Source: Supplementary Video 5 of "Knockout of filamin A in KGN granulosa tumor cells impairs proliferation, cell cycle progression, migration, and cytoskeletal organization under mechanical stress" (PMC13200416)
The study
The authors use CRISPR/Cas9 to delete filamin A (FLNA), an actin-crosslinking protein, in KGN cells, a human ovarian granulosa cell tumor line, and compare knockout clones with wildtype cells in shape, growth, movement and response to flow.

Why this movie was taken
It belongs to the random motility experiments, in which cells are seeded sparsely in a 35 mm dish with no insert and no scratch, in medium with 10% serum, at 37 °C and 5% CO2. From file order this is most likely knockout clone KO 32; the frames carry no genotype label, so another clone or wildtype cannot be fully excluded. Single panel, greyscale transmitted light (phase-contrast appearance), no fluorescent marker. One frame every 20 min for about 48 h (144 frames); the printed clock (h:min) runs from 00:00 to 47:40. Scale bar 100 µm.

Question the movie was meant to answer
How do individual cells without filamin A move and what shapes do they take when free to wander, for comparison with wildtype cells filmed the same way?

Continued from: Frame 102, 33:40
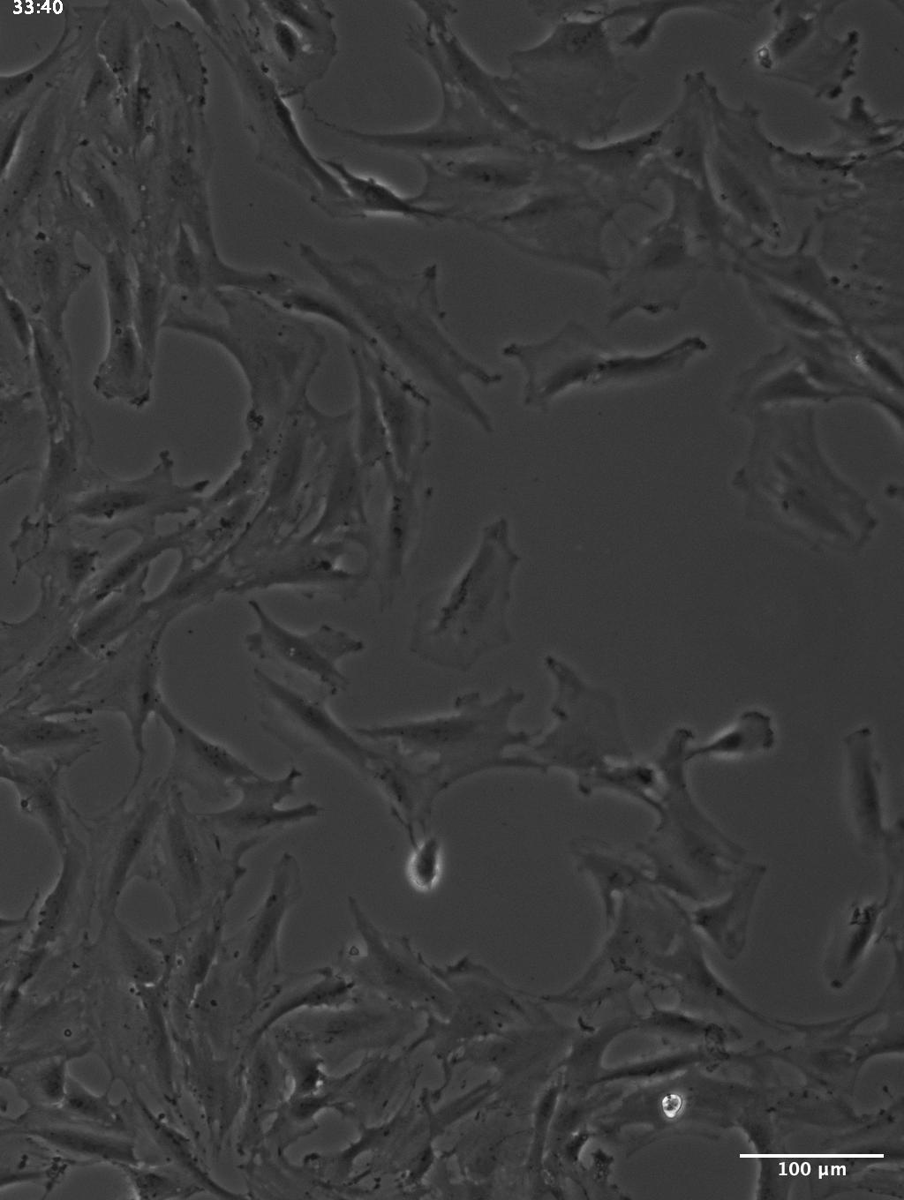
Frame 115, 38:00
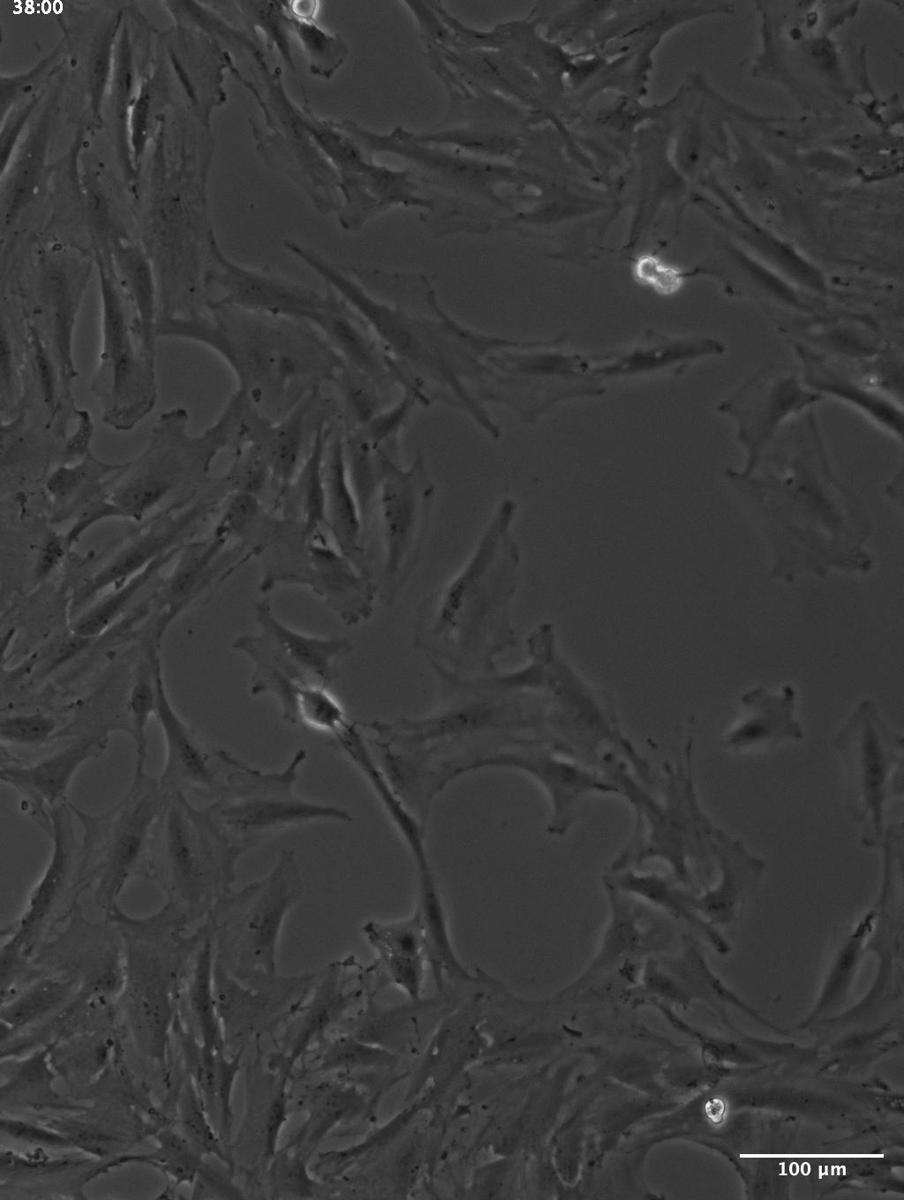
The cells tie their groups together by extending and joining end to end, while division continues. The downward spindle is a full sphere on two threads at 34:00 and already waisted at 34:20. By 35:40 two dark bodies lie end to end across a fine boundary, so it probably divided. This pair reaches the lower cluster by about 36:00. A cell at its foot then rounds on radiating threads at 37:00, is lobed at 37:20 and flattens again by 38:00, yet the pair stays attached, so other adhesions probably hold it there. By 38:00 a taut strand roughly 180 µm long spans the gap, with a bright body at its upper end, perhaps entering mitosis. The horizontal spindle and its broad left neighbor meet by 36:00 and then share a smooth edge, suggesting a lasting, tension-bearing contact.

Separation still occurs. The outward-reaching sister at lower right loses its link between 36:00 and 36:20, so division ended isolation only for the other sister.

A left-center cell is a sphere on fine threads at 35:00 and respreading by 36:00, and a neighbor rounds briefly at 35:20. At upper right, a cell still angular and attached at 37:20 is two-lobed by 38:00, the usual fast rounding and cleavage. The freed sister shifts only about 20 µm, so cells still reshape more than they travel.

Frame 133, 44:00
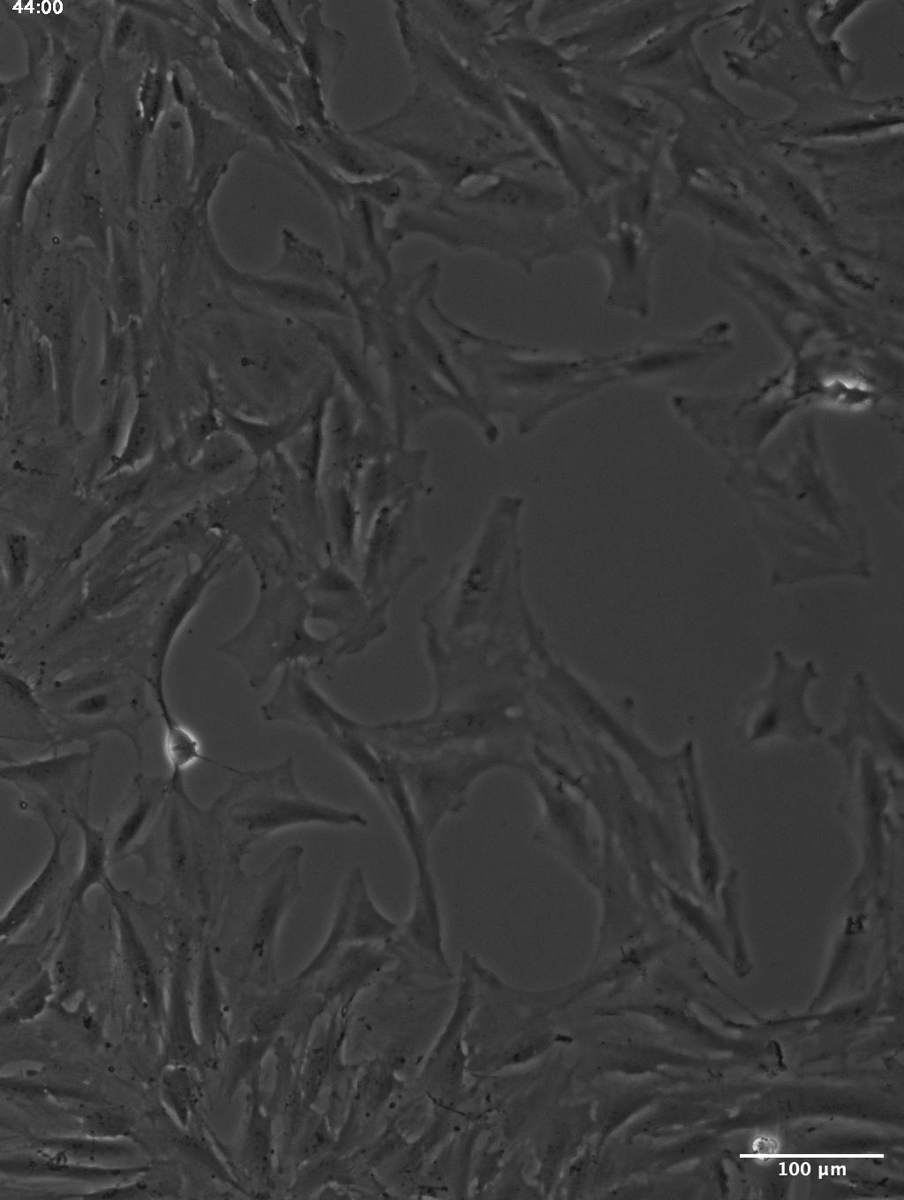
The cells now close gaps between groups by protruding from both sides. A cell in the upper cluster fans a lobe down from 39:00 as a central spindle reaches up; a narrow gap remains at 41:00, they touch by 42:00, and by 44:00 they form a continuous column, probably stabilized by new adhesion. The upright central cell likewise joins its broad neighbor by about 41:00. The long strand and the horizontal spindles stay linked, supporting lasting, load-bearing contacts.

Division continues. The strand's bright body is two dark bodies by 38:20 and two spread daughters by 39:00, so the strand survives division within it. The upper-right doublet flattens by 39:00, and its daughter or daughters push a blunt protrusion downward by 41:00. In the central cluster one cell is round at 40:20 and another at 41:20, each two-lobed 20 minutes later, and a right-hand cell is a sphere at 43:40 and elongating at 44:00. On the left, a curved cell still spread at 43:40 is a bright body between a thick stalk and fine threads at 44:00, probably entering mitosis. The remaining isolated cell shifts only about 10 µm, so the network grows mainly by spreading and division.

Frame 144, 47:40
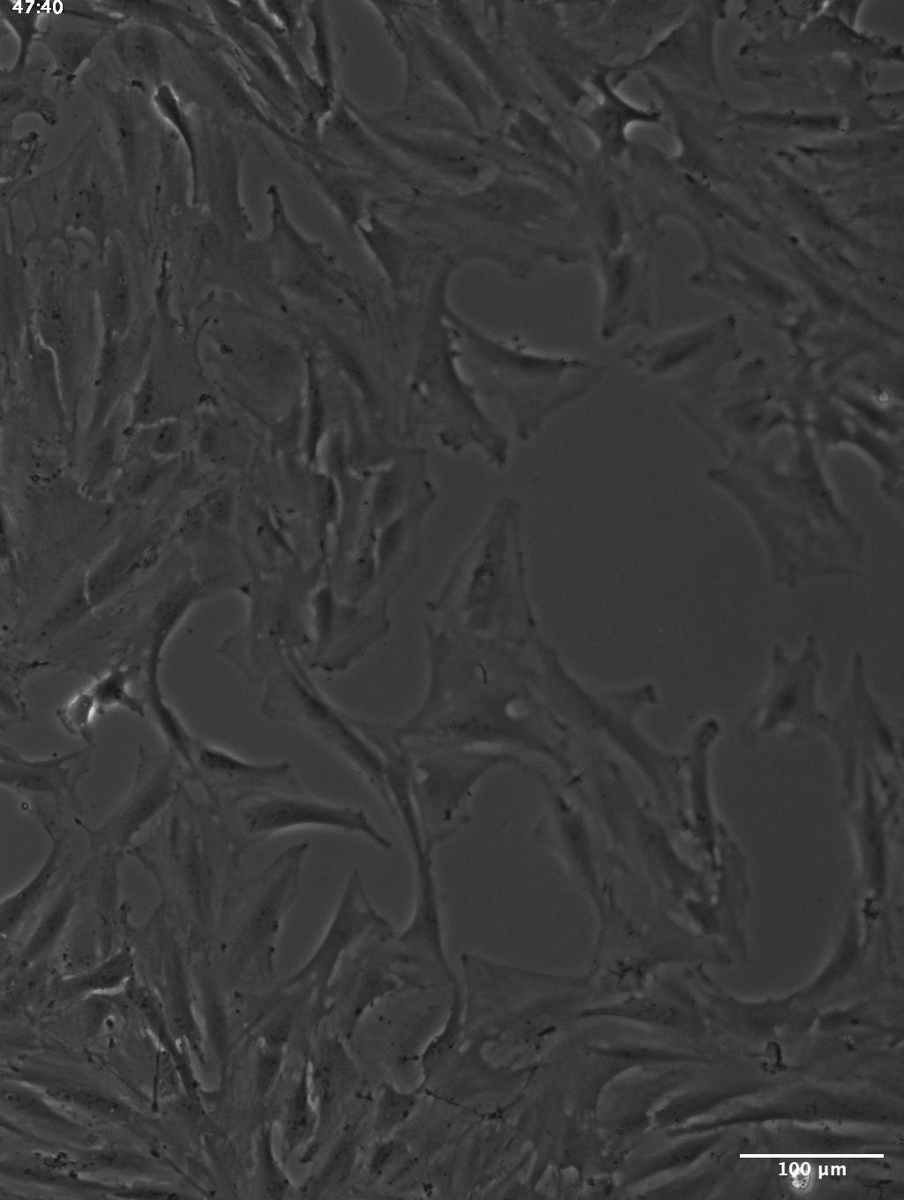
These cells are still cycling at the end of the movie, and division adds cells to the network without breaking its main links. The bright curved cell is already drawn into an upper strip and a branched lower body at 44:20, and from 44:40 two dark bodies lie end to end along its old path, supporting a fast division. A spindle below it is a sphere on fine threads at 44:40, two-lobed by 45:20 and a pair of branched, flattening daughters by 46:20. A left-hand cell, still flat at 46:20, is round at 47:00 and two-lobed at 47:40, repeating the fast course.

The right horizontal spindle now overlaps the right-hand cluster, while its link to its left partner narrows to a fine point or parts, so that contact may not last. The isolated cell broadens at its base and seems to touch its right neighbor. The long strand holds, and the upright central cell's tip barely moves.

If these are knockout cells, they can spread, divide and form tension-bearing contacts without filamin A; whether travel is impaired needs wildtype tracks.

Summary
These KGN tumor cells, probably lacking filamin A, turn a sparse population into a nearly continuous network mainly by dividing, spreading and joining, with little evident long-distance travel. At 00:00 they are scattered spindles, flat cells and small groups. Over the first hours they repeatedly shift protrusion between competing corners, probably by local actin assembly. Some retract their tails (a left-border spindle by 00:20), while one long-tailed cell stays anchored until its neighbor reaches it at 02:00. From about 03:20 they also divide. Many lose most of their adhesion, round and cleave within about 40 minutes, often hanging on threads that are probably retraction fibers, as in the burst at 14:00–16:00. A lone cell at 28:00–30:00 takes longer. Daughters respread, and two tracked pairs stay linked for about four and about five and a half hours after cleavage. Early contacts often break. From about 21:40 more of them persist, with smooth concave edges that suggest shared tension, and even cells within or beneath a long strand divide (34:00–39:00) without breaking it. By 47:40 cells enclose the remaining open substrate. Entry from outside the field may add to the filling.

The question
The movie answers partly. It shows shapes well: at 00:00 and 07:40, cells range from spindles and forked or star-shaped cells to broad flat cells, many with dark knobs and some with long tails. Individual cells polarize, protrude and retract their rears, but isolated ones mostly reshape in place: in the first 20 hours, cells that could be followed singly moved a median of about 14 µm in 3 h. By 30:00 crowding limits free wandering, so the earlier hours are the fairest test. The movie alone cannot say whether filamin loss causes weak travel or unstable fronts: the frames carry no genotype label. In the companion wildtype film, cells also have dark knobs, so these are not a knockout trait. Wildtype cells shifted about twice as far every 20 minutes (about 7 against 3–4 µm) but only slightly farther in 3 h (about 17 µm). With one field each, few tracks and a little drift, that is a hint of slower moment-to-moment movement, not proof.

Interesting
1. Sisters regain adhesion unequally. One spreads while the other stays round for one to two hours (15:40–17:00, 22:00–24:20). Integrin recovery may be independent in each daughter, or one may occupy the old footprint. The lag is clear; the cause is a guess. Test: paxillin-GFP imaging of wildtype, knockout and rescued divisions.

2. The old footprint seems to guide respreading. The three-cornered cell's daughters spread along their former threads (14:20–15:20). In other cells retraction fibers preserve a memory of the mother's shape and daughters respread along them [PMC7614879]. I am moderately sure about this case, but not that it is general here. Test: laser-cut the fibers, or use micropatterns, and measure daughter alignment.

3. Contacts become longer-lasting as the network forms (many break before 21:00; several last after 30:00). Junctions may mature, or crowding may simply leave cells less room to separate. I am moderately sure of the trend and unsure of the cause. Test: cadherin imaging, junction ablation and matched densities.

